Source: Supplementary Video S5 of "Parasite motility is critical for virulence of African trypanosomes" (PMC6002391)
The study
The authors replace both copies of LC1, a dynein subunit of the flagellum, with mutant versions in bloodstream-form parasites. They compare the movement of mutant and wild-type parasites and their ability to infect mice.

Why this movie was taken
Most motility studies use cultured cells, so the authors also filmed parasites in whole blood taken directly from infected mice. The text assigns this video to wild-type parasites; the LC1 mutant is in other videos. Parasites express mCherry (bright on dark, shown in grey), so they can be seen among densely packed red blood cells, which are not labelled. BALB/c mice were infected 2-3 days earlier; heparinized blood was warmed to 37 °C, loaded into a pre-warmed chamber and filmed within 15 min of collection. Single panel, fluorescence video microscopy, recorded at 30 frames/s; playback speed is not stated. No clock or scale bar is visible in the frames supplied. Two white circles are drawn on the image; the paper text available does not explain them.

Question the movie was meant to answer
How do individual wild-type parasites move in whole blood, and how much does movement differ between cells?

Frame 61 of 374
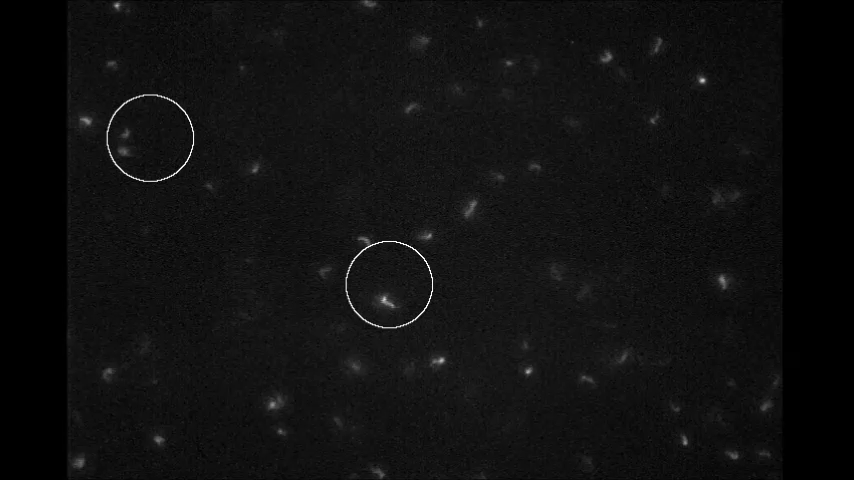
The parasites here are bloodstream-form *Trypanosoma brucei*, extracellular cells that swim between the host's red blood cells. Each normally has one flagellum, attached along most of the cell body, so the beating axoneme bends the whole cell. From other work, dynein arms slide the axonemal microtubules. Bends travelling from flagellar tip to base pull the cell forward, tip first, while reversed beats make it tumble and reorient. LC1 helps regulate the outer-arm dyneins; these wild-type parasites have it intact and show how the normal motor performs in blood. Tightly packed red cells are both obstacles and surfaces to push against, and in other studies such crowding can aid forward swimming.

Now the parasites are scattered through the blood, mostly singly, with dozens in view. mCherry reveals arcs, short rods and kinked bodies, such as the sharply bent parasite in the central circle, consistent with cells caught at different beat phases or orientations. Compact spots may be parasites seen end-on or curled, and hazy ones probably lie at other depths. The other circle holds two adjacent signals, either neighbouring parasites or possibly one dividing cell. One frame cannot show who is swimming; displacement over time must separate travelling cells from those writhing in place.

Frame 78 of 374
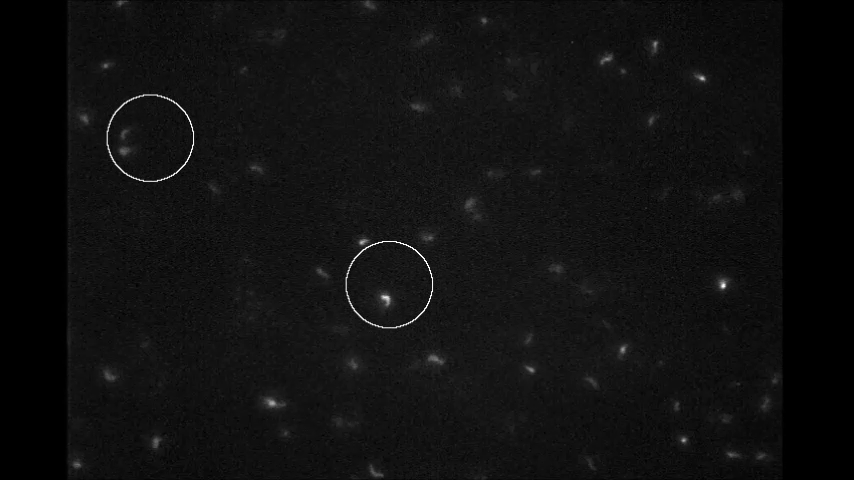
The parasites are beating hard but mostly not travelling: their flagella keep reshaping the cell bodies while nearly every cell stays within about a body length of where it was. The parasite in the central circle goes from kinked to an almost straight rod, then buckles through a zigzag into a tight hook, all at one spot. This spans about 0.6 s if playback matches recording, so its dynein motors are clearly active, and the lack of progress probably reflects tumbling, reversing beats or confinement between red cells. The interval is too short to call these cells non-swimmers.

Several compact spots lengthen into rods, and a rod near the far edge shrinks to a bright spot, supporting the earlier idea that spots are cells curled or seen end-on. In the other circle, the upper parasite bends into an arc while the lower signal fades and returns, probably by shifting in depth. They stay side by side, so neighbours and a dividing cell both remain possible.

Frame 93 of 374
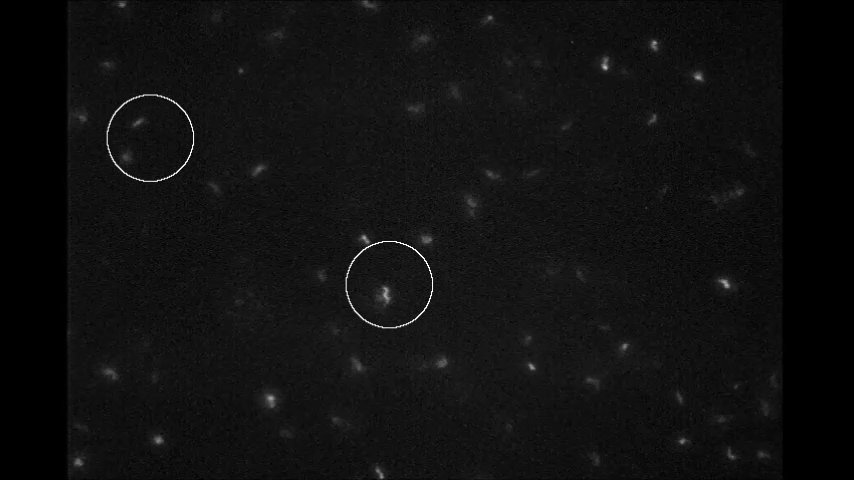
The upper parasite in the side circle has begun to travel, so its flagellar beat is now giving clear net movement. It straightens from an arc into a slanted rod and advances along its long axis in nearly every successive view, covering roughly one body length in about 0.5 s if playback is real time. Its path points into the open part of the circle. Bends running tip to base would produce this run, though the flagellar tip cannot be resolved here. Its partner stays behind, dimming and blurring, and the distance between their centres doubles to nearly two body lengths with nothing visible between them. In other work, bloodstream-form daughters stay joined at or near their posterior ends until they part (PMC4159584), which would hold their centres within about one body length. These are therefore probably two neighbours, although daughters that have just separated are not excluded.

The parasite in the central circle is just as active but goes almost nowhere: its hook opens, flips to the opposite curvature, straightens and ends as a zigzag. Most other cells also bend in place. With intact LC1 presumably shared by all, the contrast probably reflects beat direction or local red-cell packing, and the circles may mark it.

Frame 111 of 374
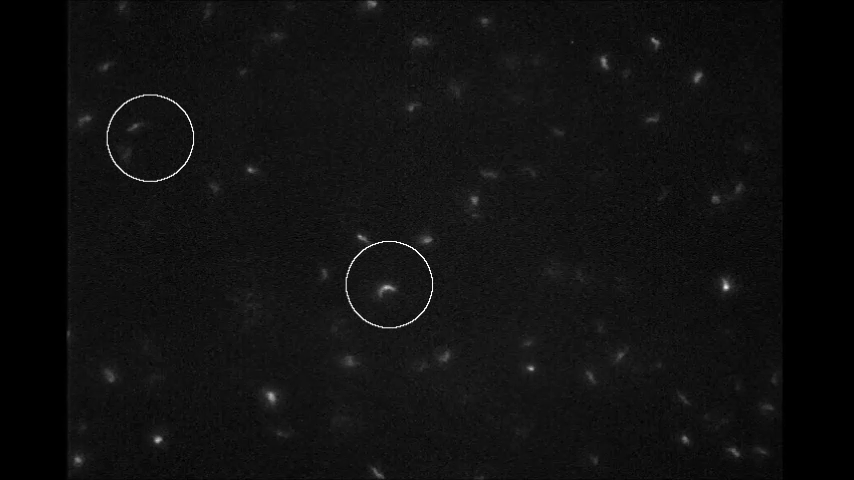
The run in the side circle has stalled after about a body length: the upper parasite shortens to a compact spot, lengthens again and ends slightly back from its furthest point. A beat reversal or contact with red cells could have stopped it. Its partner dims further, probably by leaving focus.

The central parasite is now reorienting rather than travelling. Over about 0.6 s at real-time playback, it goes from an upright zigzag through a compact hook and slanted S to a wave lying crosswise, then a smooth arc. Its long axis turns by very roughly a right angle, while its centre shifts only about a third of a body length, consistent with tumbling. In other work, base-to-tip beats swing the cell about an axis perpendicular to its length in just this way (PMC3499580). Its two neighbours also flex in place, with no common drift, so these movements are probably the cells' own rather than blood flow. These views do not show which way bends travel, so beat reversal remains a guess.

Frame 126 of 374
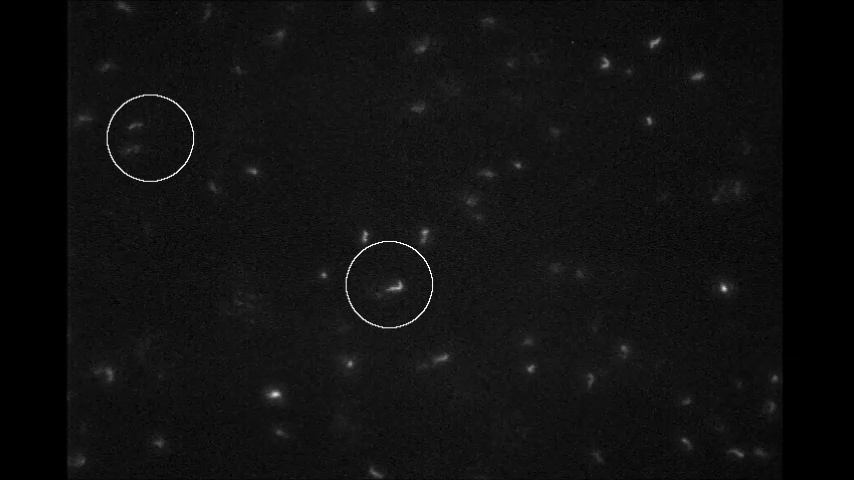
The central parasite seems to be changing from turning on the spot to a slow advance along its new axis. Its arc tightens into a peaked bend, then flattens through a shallow wave into a nearly straight rod. It keeps roughly the same orientation while its centre creeps about half a body length toward the end that finally hooks upward, in about 0.5 s at real-time playback. Its two neighbours swing upright without following, which argues against blood flow. The bends may now be pulling the cell forward, but the flagellar tip is unresolved, and the new hook could start another turn.

In the side circle, the upper parasite flexes without resuming its run. Its dim partner sharpens again into a short rod, supporting the idea that it had only shifted in depth. Elsewhere, a pair near the far edge blurs into haze, probably by leaving focus, so some movement may be hidden in depth. Most cells still beat in place.

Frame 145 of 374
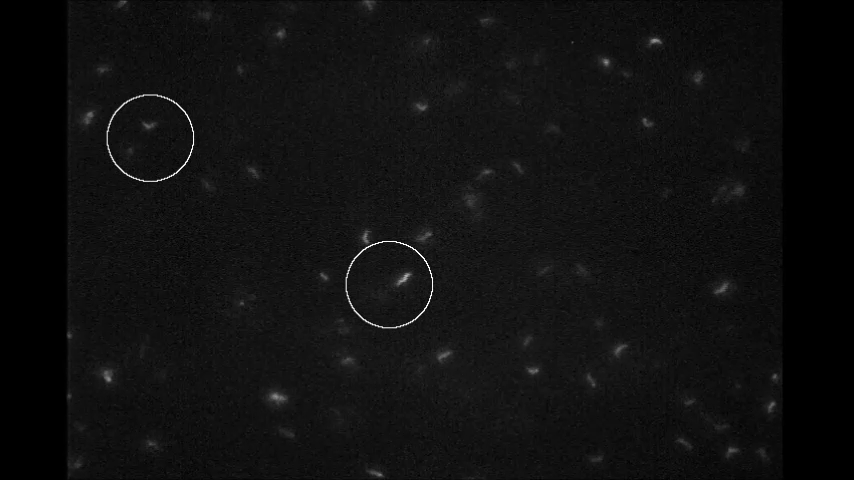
The central parasite is steering as it swims, and one bend can be followed down its body. The hook that formed at its leading end slides rearward through mid-body to the trailing end in about 0.3 s at real-time playback, while the front swings onto a new heading and the rest of the cell follows. A bend starting at the leading end and running back is what a tip-to-base beat that pulls the cell forward should look like, although the flagellar tip itself is not resolved. The centre gains a little over half a body length, pausing briefly as the hook is tightest and then moving on. As the cell leaves, a faint hazy signal is uncovered where it had been. It stays behind, so it is probably a second parasite out of focus below or above.

In the side circle, the upper parasite has resumed its run. It moves about two-thirds of a body length in its earlier general direction, mostly early on, then slows as it folds into a shallow V. Its earlier stall was therefore a pause. Its partner flexes and dims without following, further favouring two independent cells.

Elsewhere most cells still bend in place, including the central cell's two neighbours, so flow does not explain these advances.

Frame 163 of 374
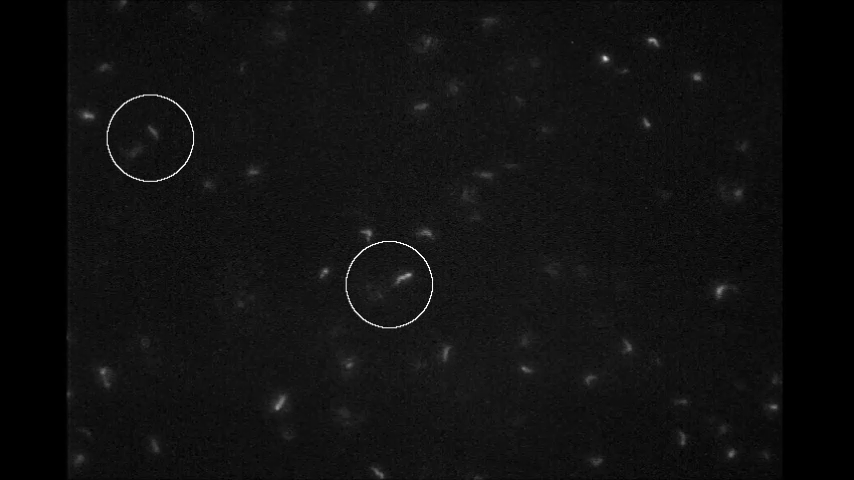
The central parasite has paused after its advance but keeps bending, so its dynein motors are working without producing travel. Its wave folds into an arch, shortens to a compact body, opens as a J, then extends through shallow waves into a slightly bent rod. After about 0.6 s at real-time playback, it lies almost where it began and on nearly the same diagonal. Alternating beat directions or a red cell ahead could cancel its progress. The hazy signal it left behind has not moved with it, as expected for a separate cell at another depth.

In the side circle, the upper parasite first flexes and shortens in place, then stretches into a slanted rod as its centre shifts roughly a third of a body length. This is probably reorientation with a small advance. Its partner spreads into haze, most likely by moving out of focus.

Elsewhere, several parasites swing their long axes without leaving, including one below and to the left of the central circle that turns from crosswise to upright. Vigorous bending with little displacement remains the commonest behaviour here.

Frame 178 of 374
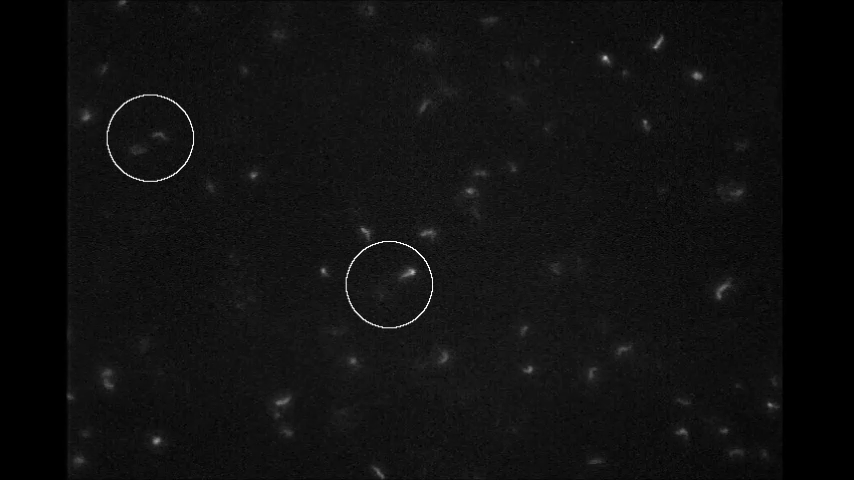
The central parasite gains a little ground again, in one short step rather than a run. Its nearly straight body shortens without moving, then buckles into a zigzag as its centre shifts about a third of a body length along its former long axis. It then folds through a hook and an inverted V and re-extends on much the same diagonal, with hardly any further gain, all in about 0.5 s at real-time playback. A few effective beats, or a push off a red cell, could give such a step, though shortening may also include tilting in depth.

In the side circle, the upper parasite moves roughly half a body length as it bends from a rod into a shallow arch. Its partner becomes more distinct while barely shifting, again suggesting a depth change.

Elsewhere the beat mainly reorients cells: one at the upper right opens from a hook through a cup into an upright rod, and another at the lower left shortens to a bright spot. Neighbours still share no drift.

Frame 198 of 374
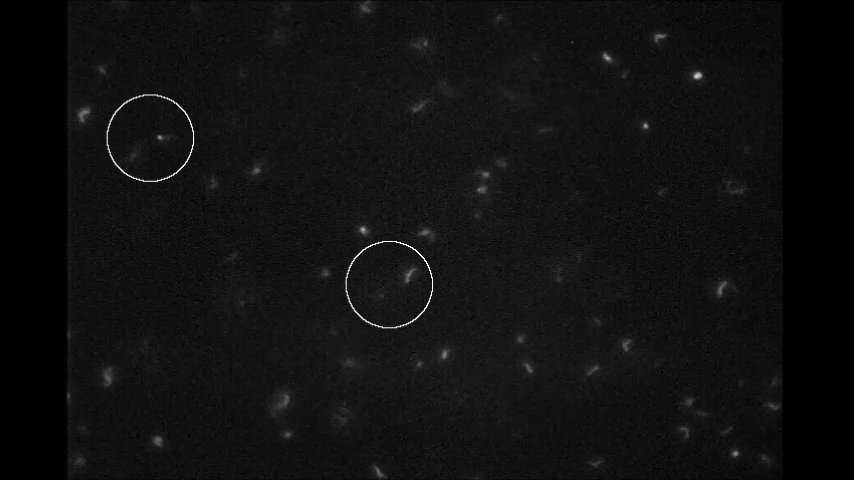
The central parasite has stalled again while its flagellum keeps bending it, so last interval's step did not grow into a run. Its diagonal rod buckles into a hooked arch, opens into a broad arc and then a shallow wave, shortens, and swings more upright with its upper end curved. Through about 0.7 s at real-time playback, its centre stays within a fraction of a body length. The late swing may be another tumble, or the body yielding against a red cell.

In the side circle, the upper parasite flattens from an arch, then collapses to a bright spot with a faint tail, with little net gain. It has probably tilted in depth. Its partner sharpens briefly, then blurs again.

The central cell's upper-left neighbour likewise goes from slanted to crosswise to compact on the spot. Farther up and right, two nearby parasites shift up to about half a body length in different directions, again arguing against flow. One bright cell near the upper right is short for most of the interval, but it is not idle: it tips from oblique to upright, shows a bright end with a fainter crosswise tail, then rounds up again. It is probably bending while seen nearly end-on.

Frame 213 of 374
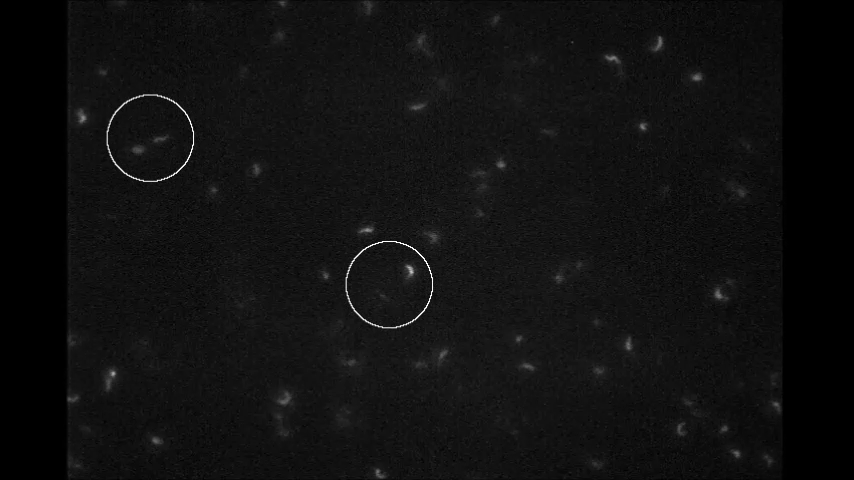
The parasites are still spending their beat on reshaping and turning. The clearest new evidence comes from the bright compact cell near the upper right: it stays a spot for about half the interval, then lengthens, first tilted and then crosswise, without leaving its place. It was therefore probably curled or end-on, and its motor is not idle. The central cell's upper-left neighbour likewise opens from a spot into a crosswise rod.

The central parasite straightens into a diagonal rod, swings upright, then quickly shortens and curls into a tight arc. Its centre shifts only about a quarter of a body length in roughly 0.5 s at real-time playback, and the curling itself could account for that.

In the side circle, the upper parasite re-extends from its spot into a short rod at the same place, supporting the earlier tilt interpretation. Its partner sharpens as it rotates crosswise and edges slightly closer, probably re-entering focus. Near mid-field, one cell brightens while those beside it fade, consistent with independent depth changes.

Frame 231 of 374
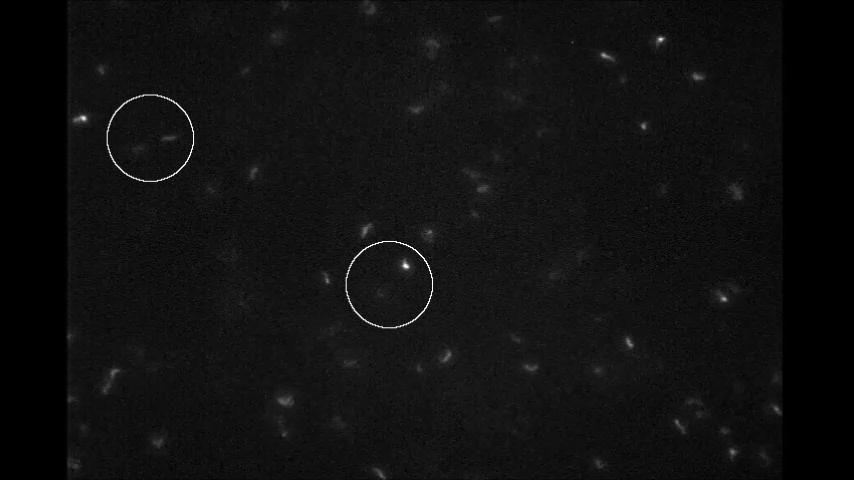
The central parasite is beating in three dimensions and is beginning to turn back: it passes repeatedly between extended and foreshortened shapes while its centre starts to move on a new heading. Its arc opens into an angular hook, swings into a slanted rod and lengthens with a slight zigzag. It then shortens to a bright spot, reopens as an L and collapses again, the last cycle taking only about 0.2 s at real-time playback. Such fast reversals probably reflect tilting or rolling of a bent body rather than lasting curling. Its centre shifts about a third of a body length, partly explained by the shape change, but now away from the line of its earlier advance.

In the side circle, the upper parasite hooks, straightens and gains roughly half a body length away from its dimming partner. The partner stays put, so the gap reopens, as expected for independent swimmers.

Near mid-field, the cell that had brightened fades while one below it sharpens, suggesting opposite depth changes. Elsewhere, a hooked parasite at the upper right shrinks to a spot and the central cell's upper-left neighbour swings more upright, both essentially in place.

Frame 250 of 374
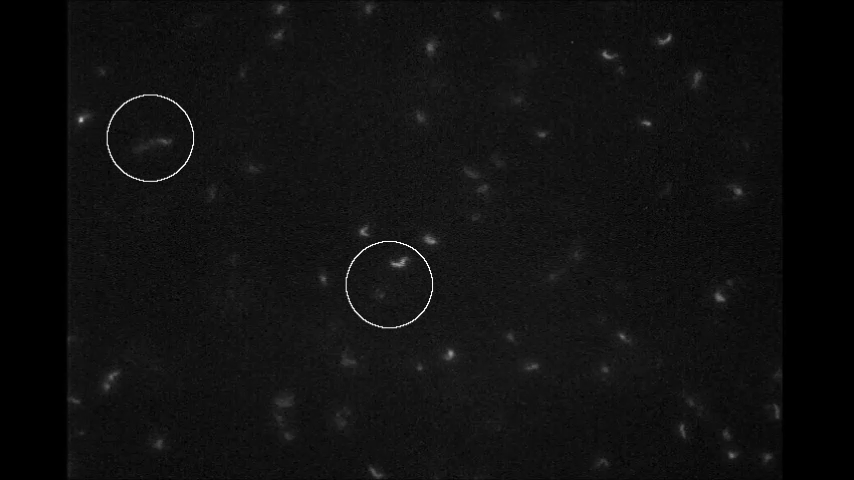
The central parasite keeps moving slowly on its new heading while its body reorients. Its spot reopens as an L, becomes an upright rod, shortens again, then extends through a slanted wave to lie crosswise with shallow bends. The axis turns by roughly a right angle from the upright rod in about 0.4 s at real-time playback. Its centre gains another third of a body length toward the side of its upper-left neighbour, continuing the previous interval's shift. Much of the bending goes into turning, by tumbling or rolling in depth, but not all of it cancels.

In the side circle, the upper parasite hooks and swings upright, then flattens and slips slightly back, while its partner lengthens and moves about a third of a body length toward it. The two now form one almost continuous streak. They may simply overlap at different depths. A late-dividing pair would also look like this, although their earlier wide separation makes that less likely.

Near the upper right, a spot and a rod each bend into arcs while a third cell swings upright, all nearly in place. The dim mid-field cells blur and return, consistent with brief excursions in depth.

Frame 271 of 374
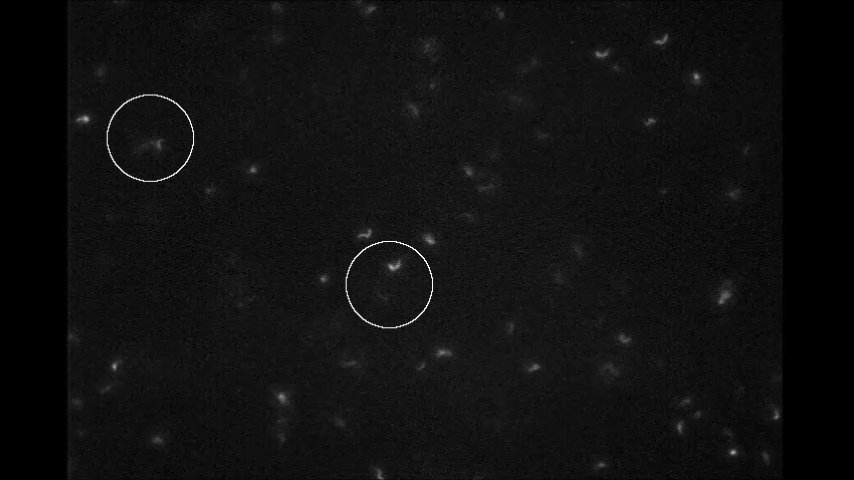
The central parasite turns its body again while its slow drift along the new heading goes on. Still carrying bends, it rotates from crosswise to a steep diagonal over about 0.5 s at real-time playback. Its upper end then curves over, and within roughly 0.1 s the cell folds into a compact V. Its centre shifts about a quarter of a body length, on much the same course as in the last two intervals. Continued beating probably swings the axis; the fold could be a stronger bend, a beat reversal or a roll in depth.

In the side circle, the brighter parasite folds from a rod into a kinked shape, while its partner remains a faint streak beside it. The brighter cell slips back by about a third of a body length and the partner barely moves, so overlap and late division both stay possible.

At the lower left, one elongated signal resolves into two as the upper part moves nearly half a body length away and the lower part stays. They could be two overlapping cells coming apart or daughters separating, and this view does not decide. The cell below the central circle opens from a spot into a crosswise rod, and most others bend in place.

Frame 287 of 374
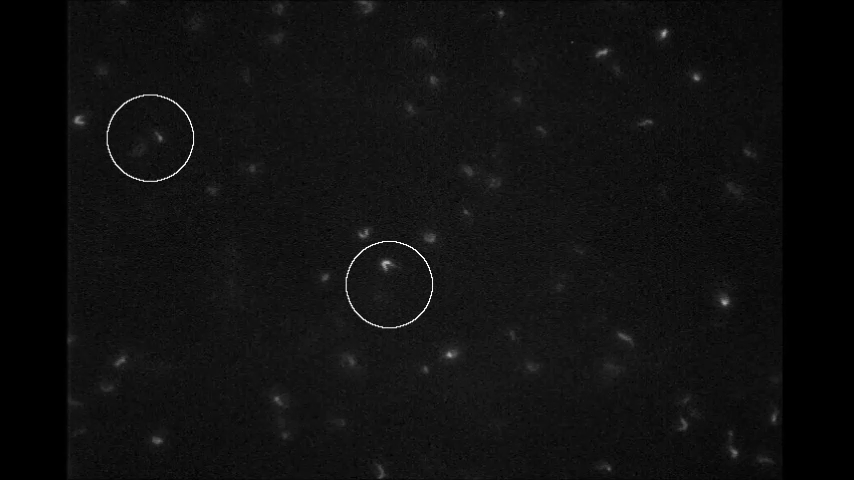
The central parasite cycles through a bend and its opposite while still making slow headway. Its V opens into a shallow crosswise wave, almost straight within about 0.3 s at real-time playback. The body then shortens, arches the other way and folds into a chevron. Curvature of alternating sign is what an actively beating axoneme should produce, although rolling of a bent cell could look similar. Its centre shifts about four-tenths of a body length in the direction it has been drifting. The last four intervals together carry it more than a body length in about 2.5 s, nearly opposite to its earlier advance. This is better read as slow swimming through a wide turn than as writhing on the spot.

In the side circle, the kinked parasite straightens into a steep rod and moves about a third of a body length away from its partner. The streak resolves into two separate signals, so it was probably an overlap, again favouring neighbours, though division is not excluded.

Shape changes remain unsynchronised: a rod below and right of the central circle shortens to a bright spot, while a spot at the lower right extends into an upright rod. Both stay nearly in place, consistent with independent bending or tilting rather than flow.

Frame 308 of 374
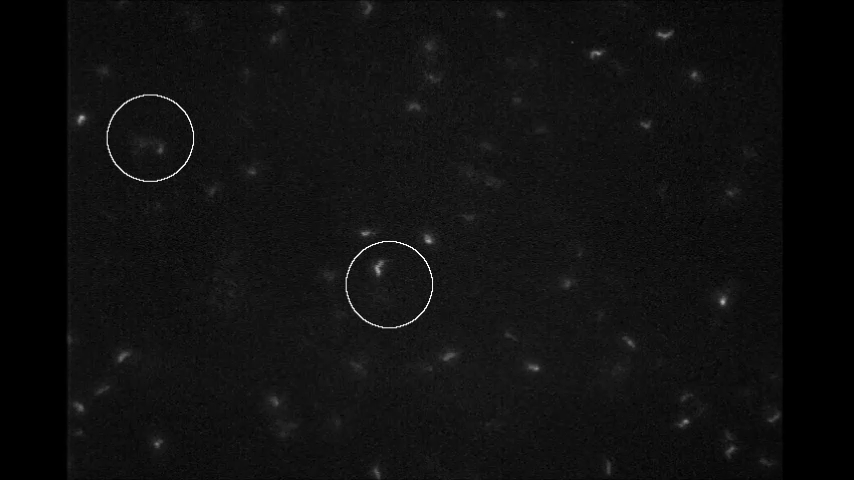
The central parasite keeps gaining ground slowly, with nearly half a body length to show for about 0.7 s of bending at real-time playback. Its chevron opens into an inverted V, straightens to a slanted rod within about 0.25 s, then bunches up before standing upright, first hooked at the top and then zigzagged. The shift, partly due to the shape change, follows the same turning course as before, and the cell has now crossed beneath its two neighbours to the opposite side of the circle. That makes roughly one and a half body lengths in 3 s. The beat is therefore moving it, only weakly; whether reversals or red cells slow it is unresolved.

In the side circle, the brighter parasite bends and shortens as it moves about half a body length, dimming to a small spot that again seems joined to its hazy partner by a faint arc. Overlap remains likelier than division, since they separated just before.

Depth changes stay independent: the mid-field pair fades while cells below and to its right sharpen. Near the upper right, a compact cell lengthens into a crosswise cup in place.

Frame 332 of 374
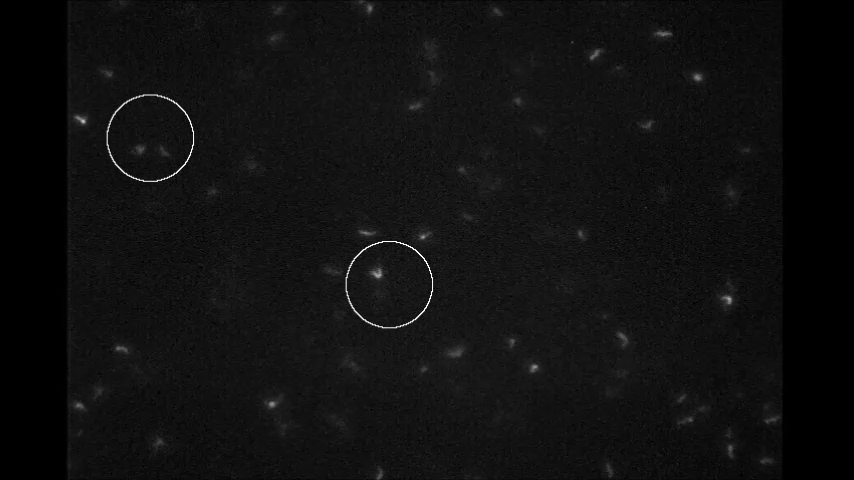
Individual parasites still differ sharply in how much travel their beating produces. The clearest mover is now a dim cell to the right of the central circle, which climbs nearly a body length, mostly within the first 0.5 s at real-time playback, then nearly stops as it sharpens. This is probably a short run combined with a rise into focus. The brighter cell below it fades to haze without following, so neither flow nor a shared focus change explains both.

The central parasite holds a slanted axis for about half a second, alternating between a zigzag and a nearly straight rod, then folds into a V within roughly 0.1 s and tightens further. Its centre shifts about a quarter of a body length and its course bends round again, now back toward the side of the circle where it began. Holding its axis gave only slow headway, so bends may be partly cancelling, or red cells may be in its way.

In the side circle, the faint bridge comes and goes before two compact signals stand clearly apart, which again favours overlapping neighbours. Far to the right, a spot lengthens into an upright rod and cups in place.

